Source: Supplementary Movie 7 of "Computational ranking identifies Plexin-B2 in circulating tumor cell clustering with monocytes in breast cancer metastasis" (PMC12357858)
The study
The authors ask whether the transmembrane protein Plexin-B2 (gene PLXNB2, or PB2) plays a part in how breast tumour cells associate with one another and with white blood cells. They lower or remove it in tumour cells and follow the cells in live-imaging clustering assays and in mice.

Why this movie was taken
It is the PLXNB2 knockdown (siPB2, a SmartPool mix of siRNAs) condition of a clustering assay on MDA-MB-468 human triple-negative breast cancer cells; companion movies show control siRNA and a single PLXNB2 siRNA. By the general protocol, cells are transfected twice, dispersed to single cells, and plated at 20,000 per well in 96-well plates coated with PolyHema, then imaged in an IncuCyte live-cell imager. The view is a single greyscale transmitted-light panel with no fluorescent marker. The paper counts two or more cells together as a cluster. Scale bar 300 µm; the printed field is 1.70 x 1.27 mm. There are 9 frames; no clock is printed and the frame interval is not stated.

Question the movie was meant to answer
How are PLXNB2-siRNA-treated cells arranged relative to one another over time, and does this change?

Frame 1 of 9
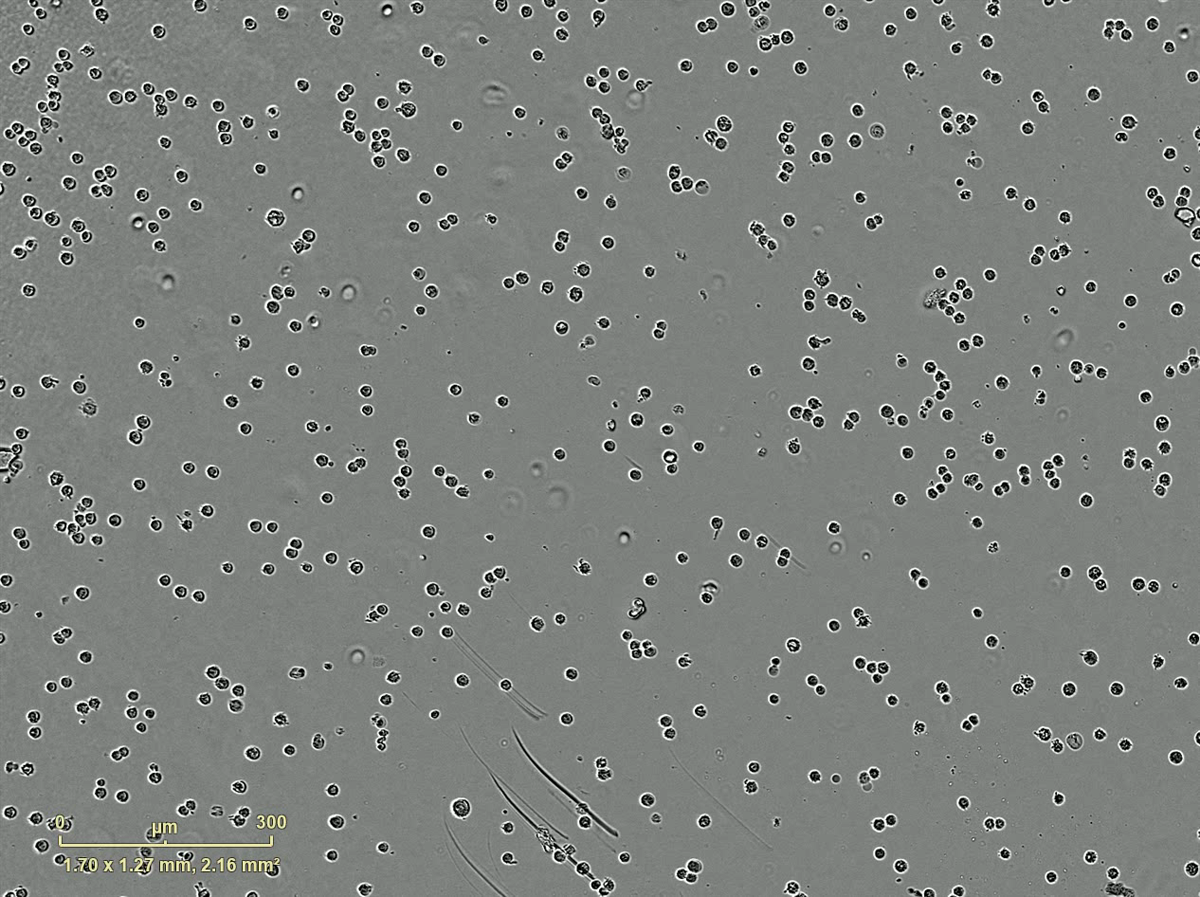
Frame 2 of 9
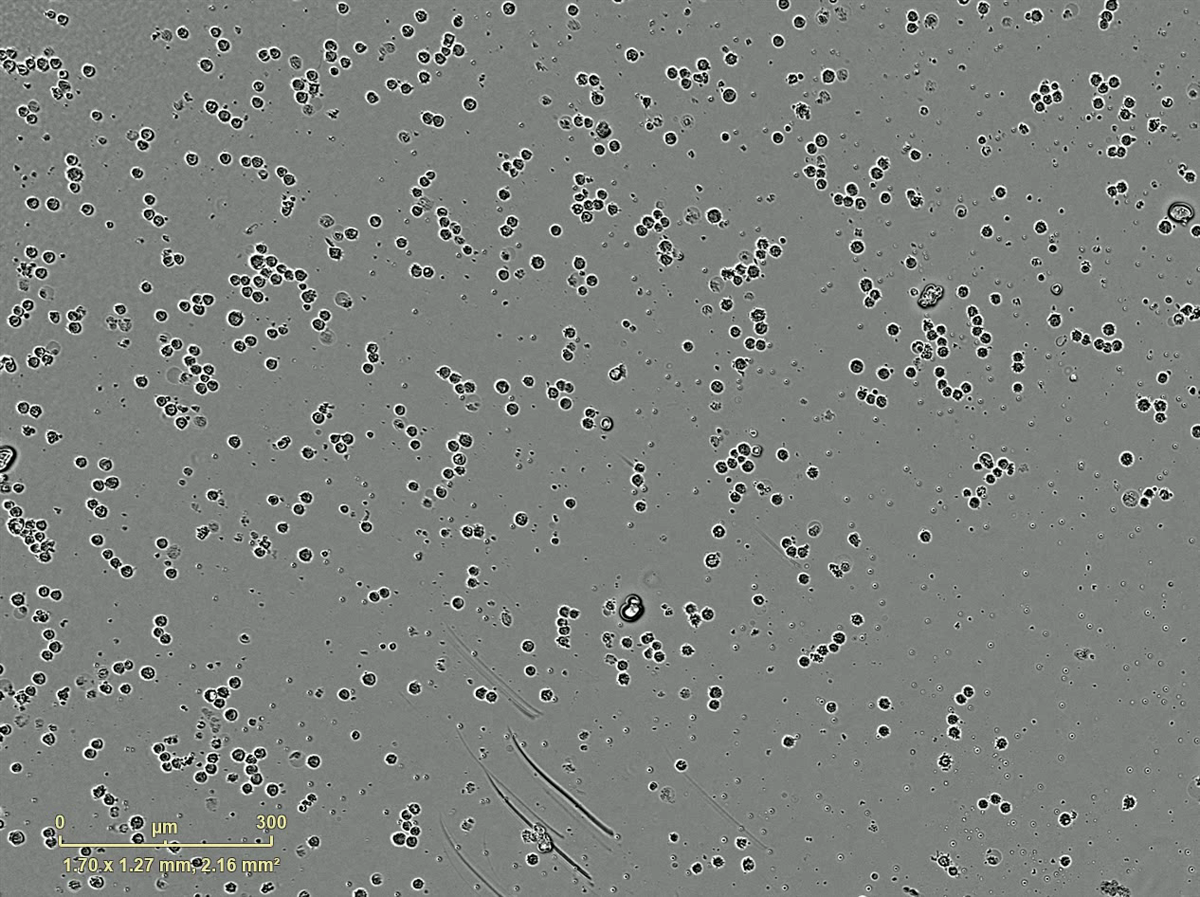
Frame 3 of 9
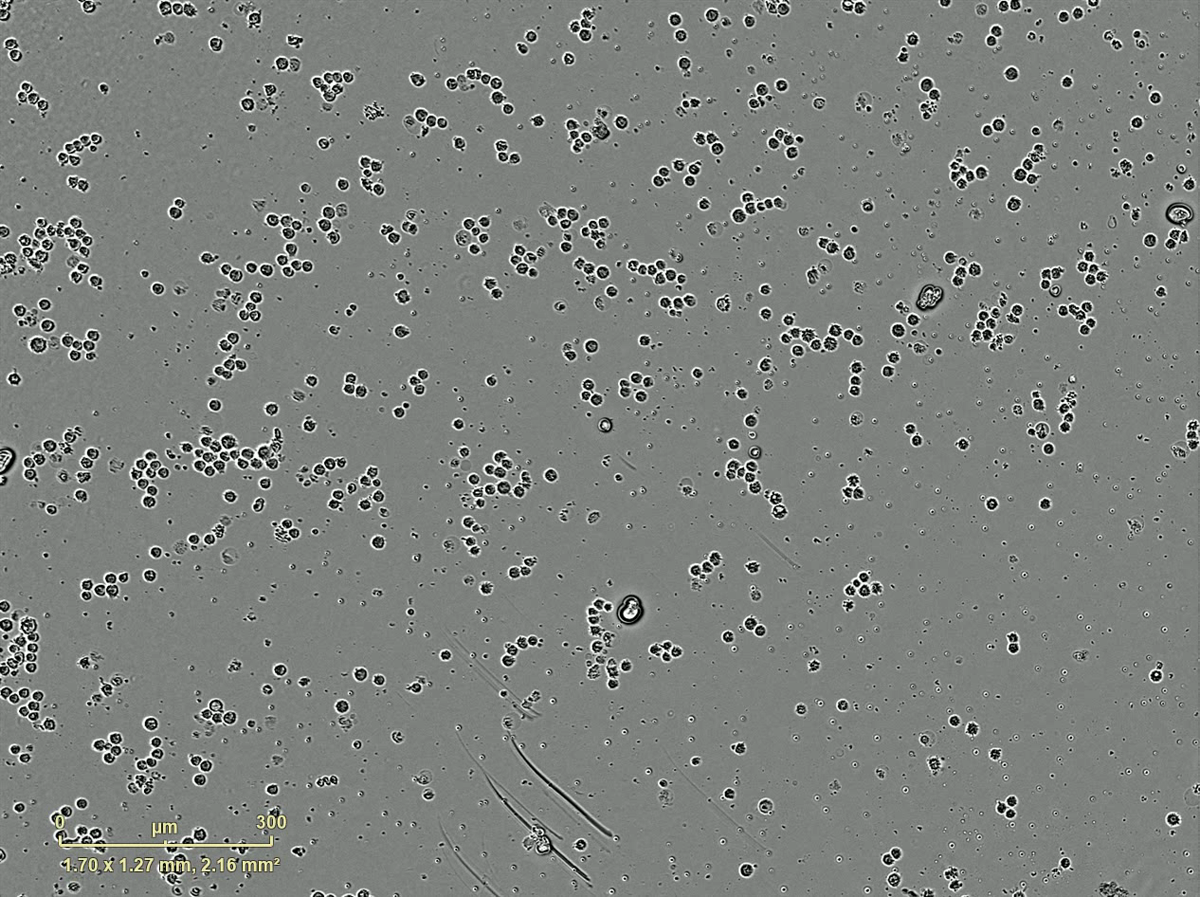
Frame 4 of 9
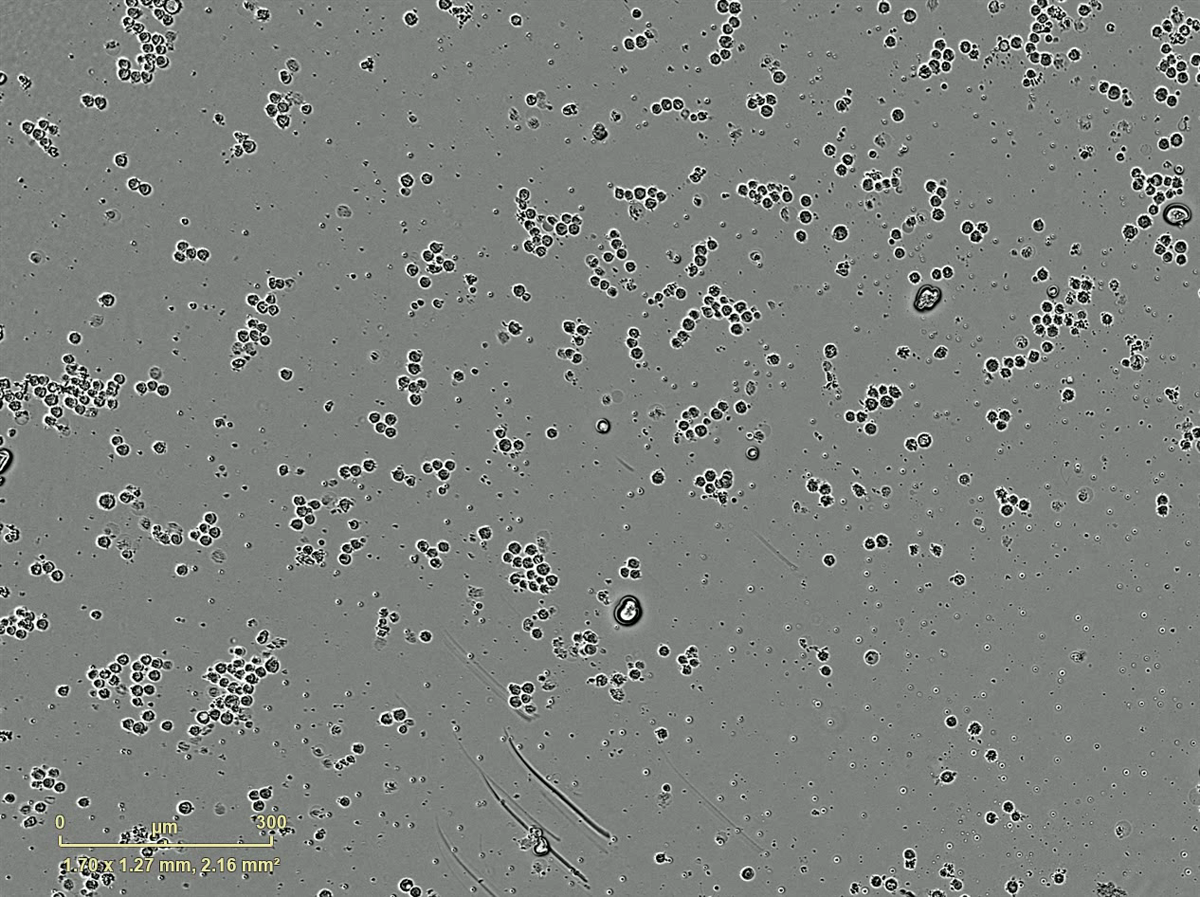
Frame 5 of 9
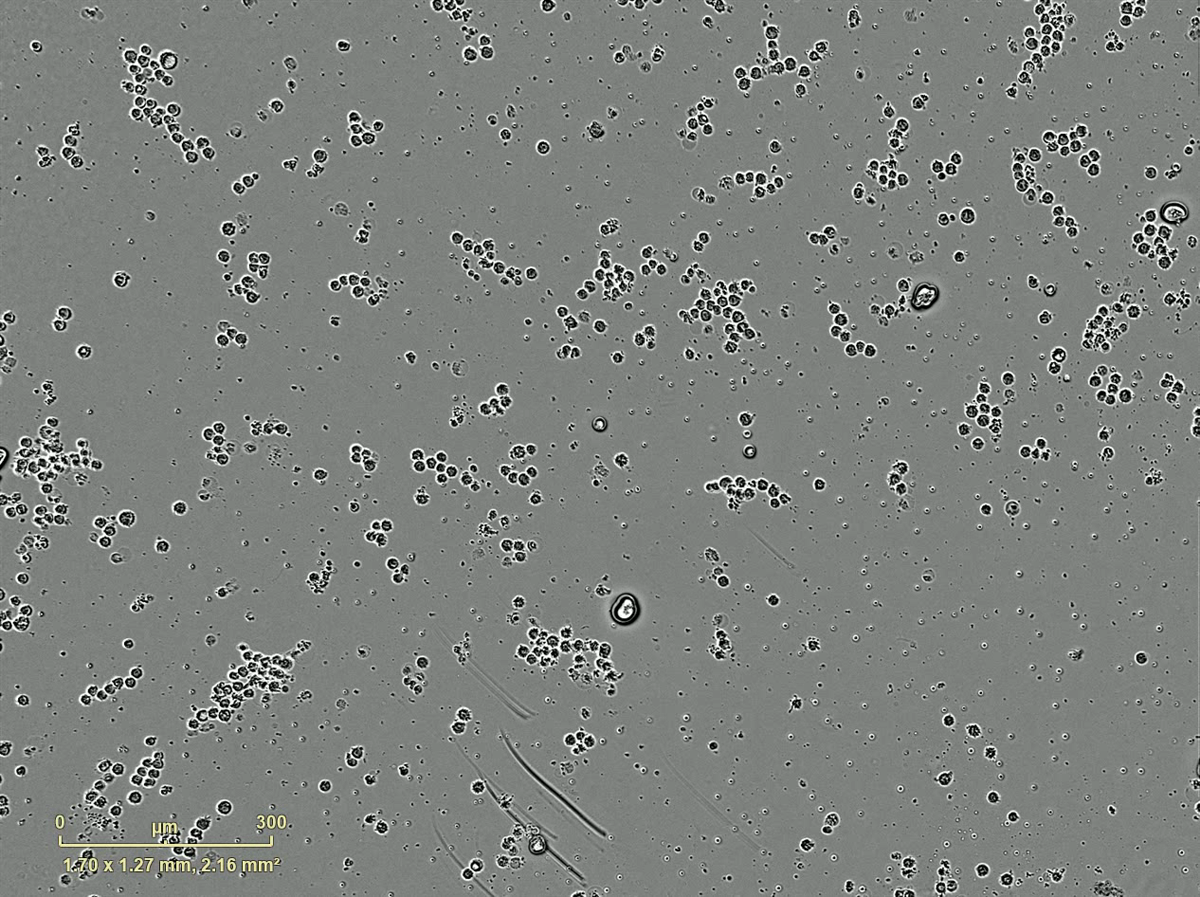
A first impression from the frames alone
Local crowding by moving medium may set cluster size as much as adhesion does. Seen: cells start evenly spread, then the lower right thins early and stays sparse with small groups, while large rafts form in crowded regions. The notes record the same drain in the control, a much larger cell number carried into the control field, and a similar late share of cells in big groups in its sparser half. Inference: encounter rate could account for part of an apparent knockdown effect. This matters to the main question because cluster size alone does not isolate Plexin-B2-dependent adhesion.

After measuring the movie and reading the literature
Crowding tracks part of knockdown's smaller clusters
In one filmed well per condition, loose breast tumour cells gather in some patches and leave others bare, and clump size goes closely with how crowded a patch is, but in crowded patches control cells still form bigger clumps than Plexin-B2-depleted cells, and these movies cannot say whether crowding causes the clumps or the clumps cause the crowding.

What cannot be settled here comes first: whether crowding causes large rafts, or sticking makes places crowded. That needs whole-well images, several wells per condition and the chance that a contact holds. I had one field per condition, and density matching in one cell line.

MDA-MB-468 cells on a non-adhesive coat do not stay evenly spread. In the siPB2 movie the lower right falls from 130 cells to about 85 by frames 3-5 while upper-right and lower-left quadrants reach 294 and 245; it later refills to 141. The control starts alike (594 against 614), drains the same corner, and peaks at 1004 against 805. In its sparser half, frames 5-8, 0.22-0.26 of cells are in groups of ten or more, against 0.31-0.48 in siPB2 halves. The first reader's description is confirmed, with the late refill as a qualification. siPB2-10 behaves differently: its field empties, 471 to 230.

Cluster size follows local density closely. Adding density raises explained variance from 29% to 78% and moves the siPB2/siCon ratio from 0.43 to 0.72. The share of cells in large groups is alike up to about 180 cells per quarter field, but above 200 it is 0.51-0.53 in control (13 and 5 windows) and 0.30-0.31 in siPB2 (17 and 2 windows). Other measures are less kind to crowding: mean sizes favour control in 3 of 4 shared tile bins, and raft areas in 3 of 3 comparable cover bins. A residual difference therefore remains, and adjustment is partly circular. The claim that crowding matters as much as adhesion is not shown.

'Moving medium' is also not shown. Later frames move little beyond stage jitter, and early ones are too decorrelated to follow. Settling, convection, the coat and handling remain open. Some sparse-corner objects are immobile, so that corner is a weak test of encounter rate.

Of five other movies, two show depletion beside rafts and three mainly lose cells; the control field gained more in two of two pairs.

The paper reports area and number over replicates, five models and rescue, so random pooling is unlikely to explain its conclusion. I found no density matching in what I read, and the control crop in Fig. 3f is more crowded. That aggregation depends on encounter as well as adhesion is known in another system (PMC3422298). This is an assay caveat of modest interest.

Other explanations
1. Adhesion is upstream; dense patches are its result. For: dense patch and large rafts appear together at siCon f2 from near-equal starts (594, 614), and a size difference persists at matched density. Against as sole cause: a net gain of about 400 cells in the field needs settling or transport, though adhesion may retain cells. About 0.3 as the main cause; not excluded.
2. Chance position of the field relative to pooling. For: one field per condition. Against for the paper: same direction over replicates, five cell models and knockout with rescue (Figs 3, S5). About 0.4 that it inflates this movie pair; untested.
3. Cell loss or death lowers density in knockdown. For: counts fall in 3 of 3 of the movies listed as losing cells, with debris; Fig. S5a plots lower 60 h confluence for siPB2 in MDA-MB-231 (p=0.02). Against: siPB2-10 growth is not significantly changed there; text says viability is uncompromised at 4-6 h; siPB2 Movie 7 itself does not lose cells before f5; cells may leave the field. Undecided.
4. Sparse-corner groups are stuck leftovers. After stage correction BR detections staying within 5 px are 0.17-0.31 in siPB2 and 0.26-0.34 in siCon (shifted null 0.01-0.06). BR is the highest quadrant in 6 of 6 siCon intervals but only 4 of 6 siPB2 intervals (BL is higher or equal in the others). Partial contributor; weakens the corner as an encounter-rate test.
5. Steady medium flow. Not shown: where correlation is usable (after about f4), most whole-field shifts are about stage jitter (10 px or so); f1-3 too decorrelated for direction. Settling, convection, uneven coat and handling all remain possible.

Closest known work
Nearest, opened at passages: PMC3422298 (MDCK). Aggregation depends on contact lifetime and on transport time between cells, and higher seeding density is predicted to shift it from transport- to adhesion-limited. Same principle. Differs: adherent migrating cells, drifting cells removed, density effect predicted rather than measured in the passages read. Left as new: only a density-matched look at one Plexin-B2 knockdown movie set.
PMC5828067, opened at passages: MCF7 anchorage-independent clustering by area shrinkage; abstract says aggregation is independent of migration; no density match in the passages read.
PMC8120216, opened at passages: IncuCyte clustering of TNBC PDX cells, 3-5 wells, 2 images per well; no density match in the passages read.
PMC7847029, PMC11705735, PMC12881594, PMC8024881: search results only, not opened. The search was limited to openly licensed papers.

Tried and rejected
Ring-template detection gave false hits on background; replaced. Drift correlation recovered a known shift (0.86 at 20,-40) but did not resolve f1-3. Stage registration failed for siPB2-10 (scores 0.01-0.19) and is weak for siPB2 at f7-8 (0.28), so siPB2-10 immobile fractions are not used. Late MDA-MB-231 control counts rejected for defocus. Matching Fig. 3f crops to movie frames by eye failed, so frame times are unknown. The top mask-cover bin (>0.14) is not used as matched, since mean cover differs (0.193 and 0.156).

